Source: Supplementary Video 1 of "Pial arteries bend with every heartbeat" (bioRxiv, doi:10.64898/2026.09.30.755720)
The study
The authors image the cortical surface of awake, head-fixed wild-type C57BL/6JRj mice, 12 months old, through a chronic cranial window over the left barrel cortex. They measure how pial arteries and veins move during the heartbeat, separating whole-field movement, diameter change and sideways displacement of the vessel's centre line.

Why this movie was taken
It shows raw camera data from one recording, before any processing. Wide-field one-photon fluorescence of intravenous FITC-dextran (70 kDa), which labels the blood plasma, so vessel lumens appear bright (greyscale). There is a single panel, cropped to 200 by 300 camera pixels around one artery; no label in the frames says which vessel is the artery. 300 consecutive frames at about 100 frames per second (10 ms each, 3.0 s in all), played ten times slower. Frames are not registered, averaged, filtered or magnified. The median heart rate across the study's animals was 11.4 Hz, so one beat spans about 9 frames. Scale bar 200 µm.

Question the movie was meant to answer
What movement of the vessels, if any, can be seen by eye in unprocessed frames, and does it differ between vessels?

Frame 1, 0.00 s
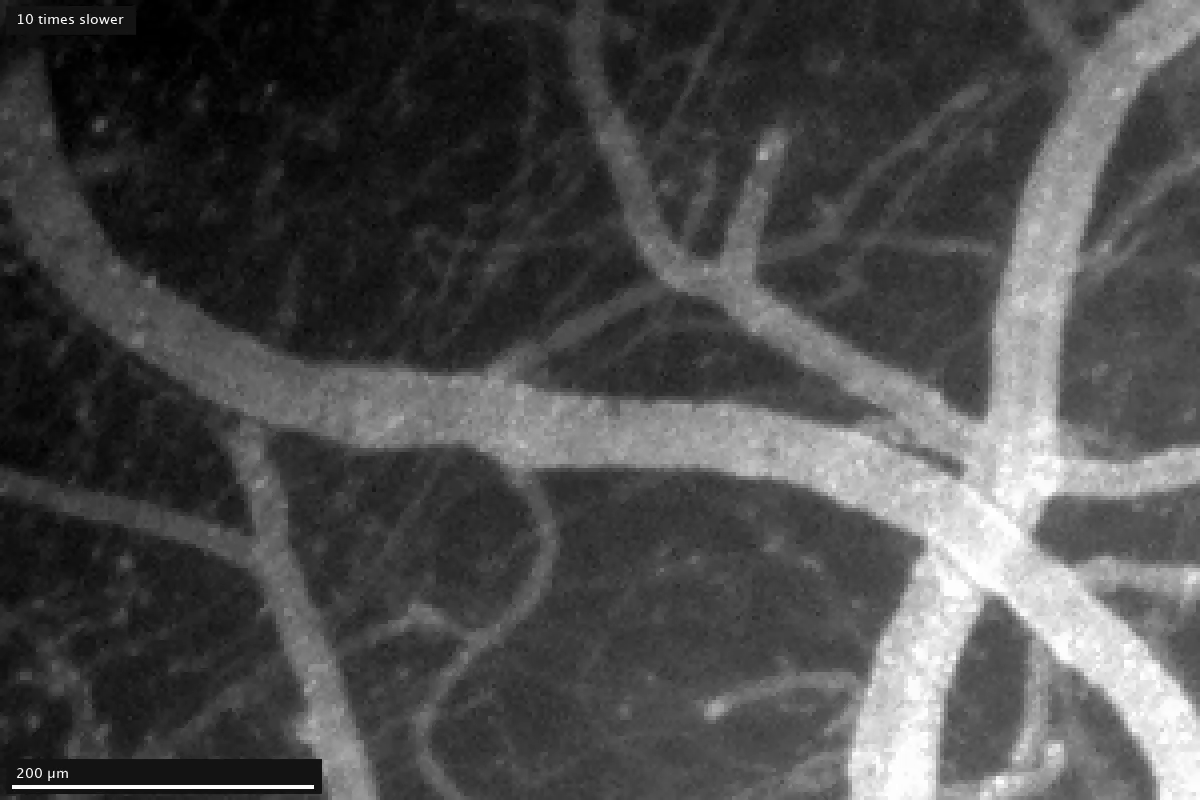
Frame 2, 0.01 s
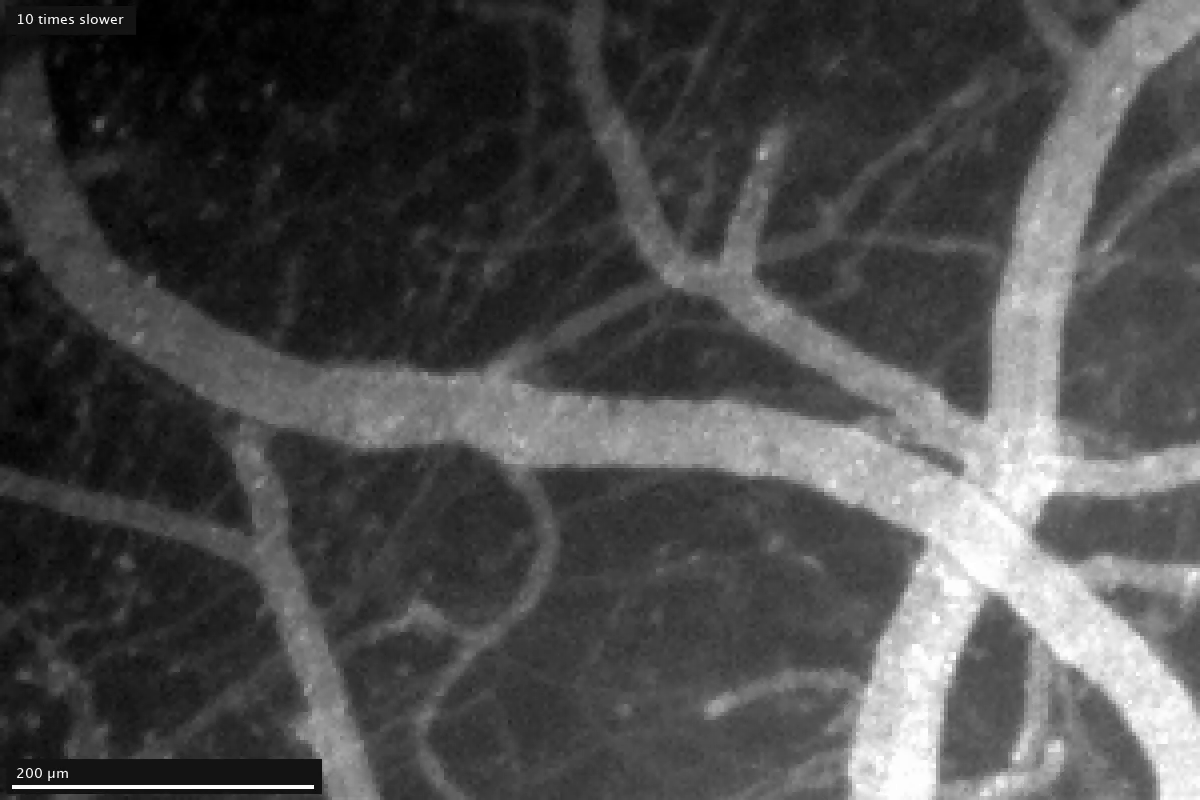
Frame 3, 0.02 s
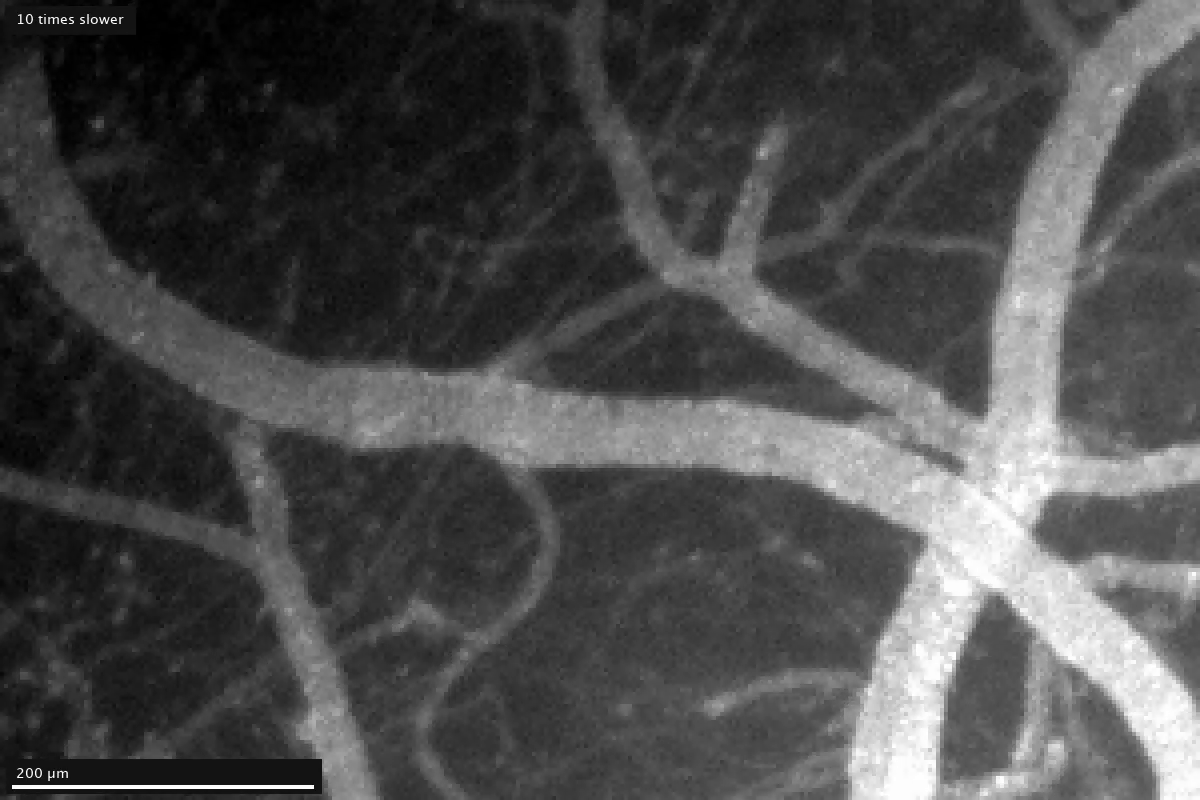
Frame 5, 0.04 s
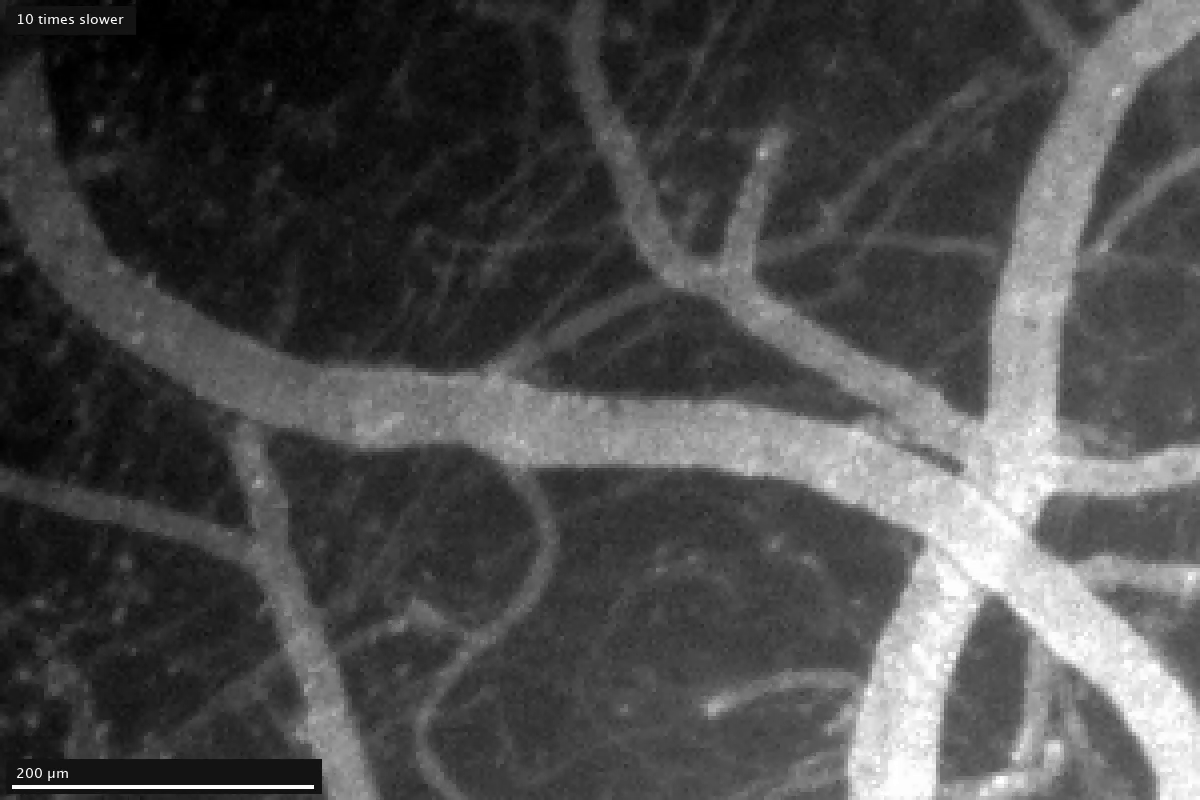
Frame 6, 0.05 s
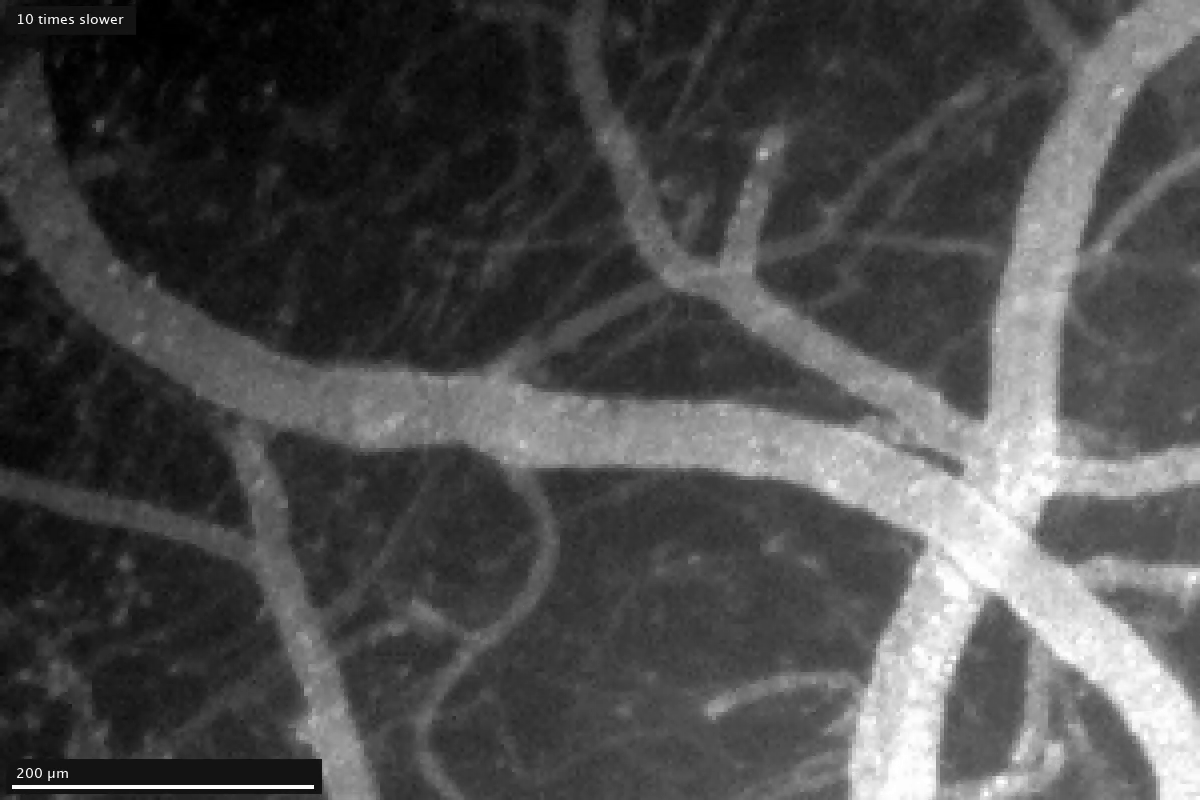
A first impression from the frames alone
Cardiac sideways displacement exceeds the change in arterial width several-fold. Both edges move the same way by about 2-3 µm, while the lumen widens by at most about 0.5 µm in my measurements. Cardiac pulsation of arteries is usually described as diameter change. A line scan fixed in space, or tracking of one edge only, would therefore mistake sway for dilation here. Inference: the sway may displace more surrounding fluid than the widening does, though it pushes on one side and draws on the other.

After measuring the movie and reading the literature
Brain-surface artery sways more than it widens
With each heartbeat one bend of this mouse brain-surface artery shifts sideways by about 2.6 micrometres while widening by about 0.3; that is the main result of the source preprint, although in two recordings the movies also show existing curves bulging outward, which the preprint's text does not mention.

The long vessel running left to right sways with every heartbeat. I fitted both walls in all 300 frames and removed background motion. At the far bend the two walls move 2.7 and 2.5 µm with the same phase while the lumen widens by about 0.3 µm. Elsewhere the contrast is weaker. Sway exceeds width change in 161 of 206 cuts but is over three times larger in only 101, and width change stays within 0.5 µm in 140. At the node between the bends widening is the larger motion, 0.46 against 0.16 µm. The reader's numbers therefore describe the far bend, as stated, not the whole artery.

Fitting or camera effects do not explain it. Synthetic sway and widening are recovered separately, a real whole-field shake leaks at most 13% into width, lumen brightness varies by at most 1.4%, and the crossing vessel moves only 0.05-0.20 µm. A second recording shows the same arterial sway, and its scrambled-timing control does not.

The finding is ordinary in the sense that matters here: it is the title result of the preprint, plotted in Fig. 1 and Supplementary Fig. 2. The fluid inference is discussed there too. An earlier modelling paper, PMC7771676, had already stated that arterial rigid motion exceeds wall expansion and mostly moves fluid around the artery. Fluid is not imaged in this movie, so that inference is untested here. The warning holds for tracking one edge, but not for a line scan that finds both.

One pattern goes beyond the text. In this movie both bends move toward their convex side when the artery is widest (r = -0.98 with signed curvature, two lobes). In the second recording 21 of 22 lobes do so at the pulse peak. On the two long paths, both in one labelled artery tree, motion and curvature share their dominant period: 474 and 474, 454 and 445 µm. Three venous paths show no relation.

Some measurements went against this. A third, unlabelled path correlates weakly, its periods differ (636 and 232 µm), and its straight parts move as much as its curves. Heavier smoothing gives 19 of 22 lobes. The scrambled control has a faint correlation, which vanishes once residual true motion is accounted for.

So for the arteries counted, the 'bending wavelength' may largely reflect meander length. That pressure pushes curves outward is inferred, not shown. The deciding test is signed displacement against resting curvature in all 19 arteries.

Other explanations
1. Whole-field motion: background cardiac slide is 0.13 (y) and 0.44 µm (x), was removed, and cannot reverse sign along one artery. Probability 0.01.
2. Focus or brightness change shifting a threshold: would move edges oppositely; edges move together and brightness varies by at most 1.4%. Probability 0.01.
3. Rolling shutter: the crossing vessel on the same lines barely moves; the paper argues the same for sign alternation. Probability 0.01.
4. Rigid translation of the artery alone: there is a node with opposed lobes. Probability below 0.01.
5. Out-of-plane or helical component: cannot be tested in one focal plane; it would add to the in-plane bend.
6. A flexural wave whose pattern is independent of resting shape: phase is nearly constant within each lobe and flips by 180° at the node, and on the two long paths of Video 2 lobes match curvature; but the third path there fits this rival better. Probability 0.25-0.3.

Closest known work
Source preprint 10.64898/2026.09.30.755720 (opened): the same result in 11 mice and 19 arteries.
PMC7771676 (opened), nearest earlier paper: read artery motion of up to about 6 µm from a published mouse movie, states 'Arterial rigid motions were of greater amplitude than the arterial wall expansions', and models fluid moving to the other side of the artery with little net flow. Same comparison and same fluid inference; differs in being a hand estimate from one movie, treated as rigid motion. After it and the preprint, nothing in the reader's finding is new.
PMC6242982 (opened by keyword): diameter by transverse line scans, whole-frame translation removed; the passages read do not report sway.
PMC10284541 (opened): flexural waves in human retinal arteries and carotid, same-sign edge motion; slow travelling wave, other vessels.
PMC13387277 (opened): asymmetric lateral wall displacement in retinal veins.
PMC8414815 (not opened, abstract only): theory of arterial lateral buckling under pressure. The only thing left as possibly new is the link to resting curves.

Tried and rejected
- The edge-picking spike near s=140 µm (4.6 µm centre, 3.7 µm width) is an artefact. It was still inside the 220 'clean' cuts of a check and the curvature test of; both were repeated without it and hardly change (medians 1.21 and 0.41; r -0.98). The beat average plotted in a check (centre 3.05, width 1.28) is centred on it and is not used.
- Drag of neighbouring tissue: 0.04-1.2 µm, no clear decay with distance, contaminated by vessel glow; inconclusive.
- The burst at 1.75-2.3 s is whole-field shake, not cardiac.
- Size compared with published medians: not evidence of anything unusual (different sampling).
- Magnified panels not used for amplitude. One short right-hand branch could not be fitted.

